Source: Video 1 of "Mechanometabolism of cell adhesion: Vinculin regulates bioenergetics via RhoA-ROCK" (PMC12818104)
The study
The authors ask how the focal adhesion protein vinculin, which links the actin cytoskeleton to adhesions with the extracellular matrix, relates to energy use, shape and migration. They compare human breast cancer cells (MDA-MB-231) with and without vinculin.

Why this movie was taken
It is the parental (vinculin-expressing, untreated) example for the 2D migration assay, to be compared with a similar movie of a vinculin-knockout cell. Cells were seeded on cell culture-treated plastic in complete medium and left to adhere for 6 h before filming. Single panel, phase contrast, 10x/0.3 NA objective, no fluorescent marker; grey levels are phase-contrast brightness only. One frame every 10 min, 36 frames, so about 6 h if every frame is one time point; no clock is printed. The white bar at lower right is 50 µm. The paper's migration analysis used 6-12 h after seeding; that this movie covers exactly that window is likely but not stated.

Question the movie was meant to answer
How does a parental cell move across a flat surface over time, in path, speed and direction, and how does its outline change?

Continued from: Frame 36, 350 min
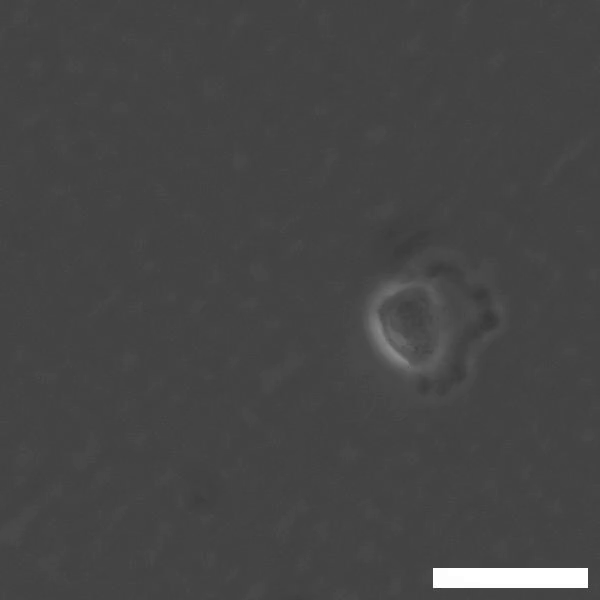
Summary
This vinculin-expressing MDA-MB-231 cell crawled by repeatedly stretching between competing lamellae, losing the weaker one and bringing its body forward as the rear let go. Actin assembly probably drives the thin edges, integrin adhesions hold them and myosin pulls the body; none is labelled here. The cell stretched from just over 50 to almost 90 µm by 50 min, and its tail snapped about 50 µm forward at 70 min. Its front then split (70-80 min) and one lobe collapsed (90 min). Later contests began around 110-120, 160 and 240 min, five in all. Weak anchors were released by 130, 170-180, 220 and 310 min, and the cell repolarised each time. Its outline cycled between stretched spindle, triangle with straight or concave edges, and compact wedge. From 330 to 350 min it moved as a broad-fronted wedge with a blunting rear, while a notch suggested another split. Vinculin may help anchors bear tension, but its role is not visible here.

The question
For this one cell, the movie answers path, direction and outline clearly, and speed approximately. Body positions at 0, 80, 150, 250 and 350 min give segments of about 36, 27, 39 and 37 µm: roughly 140 µm of path, or at least 24 µm/h on average, but only about 69 µm net displacement (about 12 µm/h). Headings turned by about 65° near 80 min and 90° after 150 min, then partly back after 250 min, so direction was not persistent. Movement was episodic, fastest when the rear came forward. Length ranged from about 40 to 90 µm. The companion knockout cell stayed under 60 µm long, was often nearly round and displaced about 40 µm net, but with one cell each this does not show what vinculin contributes, and energy is not measured.

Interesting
First, body travel coincides with rear advance: edges advanced fairly steadily, whereas the body jumped or sped up at 70, 170-180 and 220-230 min as anchors released. Release is not strictly required, since the body also moved about 9-11 µm in 10 min at 100, 240 and 350 min while the rear slid along without a snap, and the release at 130 min moved it little. Part of the link is geometric, because a retracting tail returns its cytoplasm to the body. Fairly sure of the timing, not of the cause. Elsewhere in the study, a parental cell treated only with water, filmed every 4 s, pulls in a tail by about 16 µm in about 20 s, so 10 min frames are far too slow to resolve release. Image paxillin and traction force every few seconds, and perturb myosin or calpain.

Second, a losing protrusion often narrowed before it retracted (upper-left foot by 150 min, right lobe by 200 min, left lobe by 290 min). This could reflect competition for Rac activity or actin-building components, or adhesion loss. In A431 cells, Rac activity tracks local protrusion and Rho activity tracks retraction (PMC10724141), so a local switch to Rho is another possibility. Moderately sure of the order. Rac and Rho biosensors with local photoactivation in one lobe would test it.

Third, fronts often split or notched within 40 min of rear release (70-80, 110, 230-240, 340-350 min). Recovered membrane and lower tension might allow wider, less stable fronts; in other cells membrane tension is thought to help a single front dominate (PMC13279283). Low confidence: the 160 min split preceded release, and the cell released anchors so often that some such timing is expected by chance. Cut the tail by laser, measure membrane tension and count splits.

